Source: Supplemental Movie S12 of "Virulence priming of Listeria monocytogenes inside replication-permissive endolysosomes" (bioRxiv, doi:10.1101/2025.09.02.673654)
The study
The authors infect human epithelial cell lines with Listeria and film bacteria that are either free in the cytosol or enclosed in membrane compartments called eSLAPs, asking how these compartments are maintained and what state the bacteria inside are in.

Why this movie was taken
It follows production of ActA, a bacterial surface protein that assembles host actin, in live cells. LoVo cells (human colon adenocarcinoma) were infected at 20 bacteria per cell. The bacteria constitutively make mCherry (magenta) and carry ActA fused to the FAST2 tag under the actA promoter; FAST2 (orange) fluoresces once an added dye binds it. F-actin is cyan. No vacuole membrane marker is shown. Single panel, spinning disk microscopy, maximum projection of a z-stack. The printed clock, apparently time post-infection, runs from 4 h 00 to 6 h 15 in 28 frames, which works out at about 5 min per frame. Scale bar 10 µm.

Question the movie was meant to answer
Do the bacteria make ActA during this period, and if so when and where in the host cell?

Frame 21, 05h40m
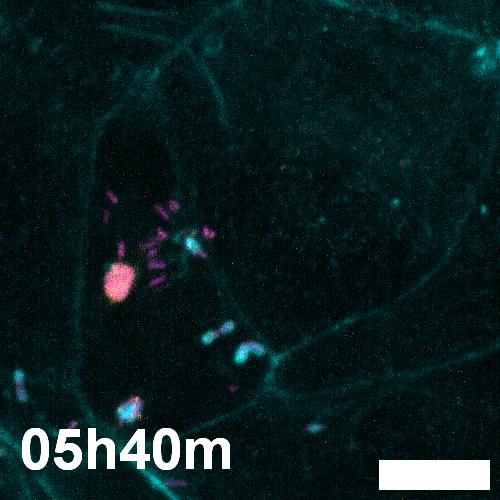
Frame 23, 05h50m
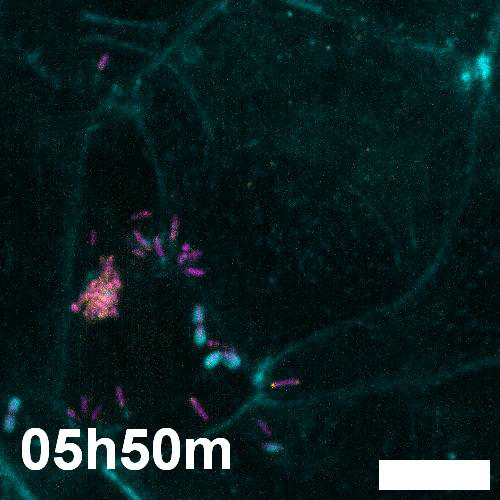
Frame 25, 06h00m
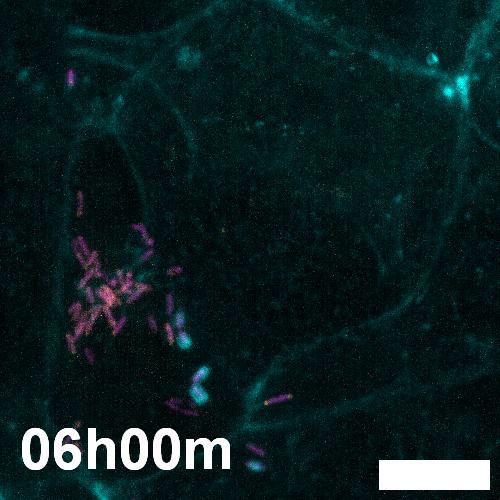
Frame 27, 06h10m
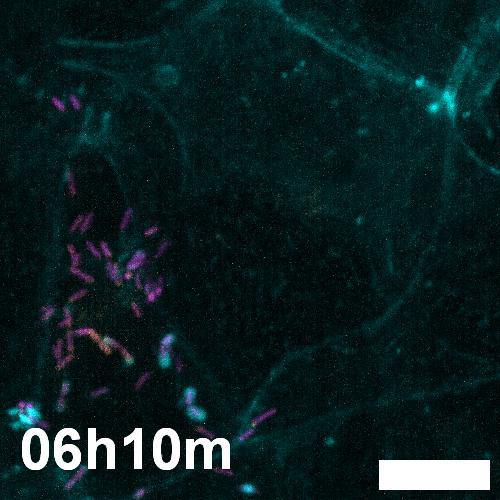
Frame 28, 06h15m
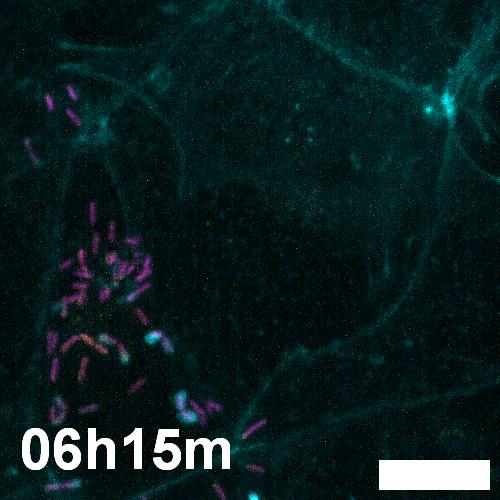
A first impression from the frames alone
The pack opens abruptly and its bacteria disperse through the cell with no visible comet tails. Seen: the body is smooth at 5h45, a ragged clump at 5h50, arms around a core at 5h55, an open cluster at 6h00, and single rods spread over about 17 µm (mixed with older rods) by 6h10. Only wisps and patches of F-actin accompany this. Known: Listeria inside host cells normally moves on actin tails, and passive diffusion of micrometre-sized rods in cytoplasm is slow. Inference: dispersal may use stored elastic or growth pressure, steric repulsion, weak actin clouds, or host flows. Comet tails shorter-lived than the 5 min interval are the main ordinary alternative.

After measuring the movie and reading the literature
Packed Listeria scatter when their vacuole breaks
When the membrane bag holding a tight ball of Listeria breaks, the bacteria loosen and spread in the host cell over about 20 minutes, an event already described; this movie cannot show whether actin tails are absent, and in another movie of the paper a minority of released bacteria do carry faint tails.

What this movie cannot decide comes first: there is no actA mutant, no block of actin assembly and no fast imaging, so the force that spreads the bacteria is untested.

What is seen is clear. Listeria in an eSLAP form a tight ball inside host membrane. In Movie S12 the one large ball stays compact until 5h45, is ragged at 5h50 and has come apart by 6h05: solidity 0.96, then 0.79, 0.52 and 0.48, while the long axis grows from 3.7 to 9.2 um. It is not a display fault. The spread is smaller than the first reader implied: newly released-looking rods span 18 um at the extremes, but their median distance from centre is 2.5-4 um, and older rods are mixed in. Five further vacuoles in three of five other movies also scatter after opening; one pack in S11 stays intact.

The interesting part was 'no comet tails'. By eye I also find no clear long tail on a released rod in S12, though actin patches and caps are present. I then tested isolated rods for actin off the ends, using the sides as control. S12 gives 3 of 11 against 1 of 11, too few to say anything. Movie S14, sampled every 2.5 minutes with a cytosol-entry label, gives 28 of 71 rod views against 12 of 71 for the sides, with roughly 8-10 looking like real tails. At that rate, S12 would show only two or three. Against my reading, most S14 rod views show no detected tail, so I lowered the mixed account (release, then actin motility in some bacteria) from 80% to 65%, and raised purely mechanical or passive spreading to 25%.

S14 also shows a core that stays and an outer fraction that travels: median radius 3.9 to 5.6 um, 90th percentile 5.7 to 17.6 um in 20 minutes. That fits motility in some bacteria but does not prove it.

The paper prints this event in Fig 5E, shows other dispersals in Fig 2, defines rupture by dispersion, times actin recruitment at a median of 10 minutes in Fig 6 and calls released bacteria immediately motile. The group's 2020 paper already reports rupture, release of membrane tension and dispersal (PMC7580998). What remains is a few numbers for one event, and an open question about the first 5-10 minutes.

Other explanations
1) Mechanical or passive spreading throughout (released membrane tension, crowding, diffusion): 25%. For: splaying in frames 23-24 before clear tails; most S14 rod views without a detected tail; the authors' 2020 legend already says membrane tension is released. Against: tails on some S14 rods and fast actin recruitment. It may be right for the first minutes; not tested. 2) Host flow or cell drift: 7%. For: the pack drifts steadily (centroid column 227 to 113). Against: rods leave in several directions while the cell outline and coated neighbours hold shape. 3) Artefact or mixing with older cytosolic rods: 3% for the opening itself, but mixing does inflate the 17 um figure.

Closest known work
PMC7580998 (passages opened; same group, LoVo cells) is nearest: eSLAPs rupture and 'bacteria dispersed into the cytosol'; the S9 Fig legend says membrane tension was released and bacteria dispersed. Same: packed ball, rupture, scattering and the tension idea. Differs: no spread measurement and no test of actin tails. Left as new here: only descriptive numbers for one event. Source preprint 10.1101/2025.09.02.673654 (opened): adds ActA priming and actin timing. PMC4430529 (search abstract only, not opened): calls delta-actA Listeria non-motile; nothing on eSLAP release.

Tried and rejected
Colour unmixing: bacteria leak into the actin image, so actin inside the pack cannot be read. FAST share as a release label: noisy, with positives before rupture. Scan for elongated actin: picks up coats and clouds, so not used as a tail count. End-versus-side tail test: side hits are high in crowded areas (12 of 71 in S14; S12 pre-rupture rods 47 of 95 ends versus 26 of 95 sides; S12 other rods 20 of 37 versus 12 of 37, many of them actin-coated), so only the end-over-side excess is informative. Striped or doubled rods (0.7 um period in S14 frame 62; doubled rods in S12 frames 25 and 27) suggest motion during the z-stack but could be neighbouring rods; speed not claimed. Rod tracking not attempted at 5 min per frame. S9 too crowded. Literature searches found no tail-independent dispersal study closer than those named.

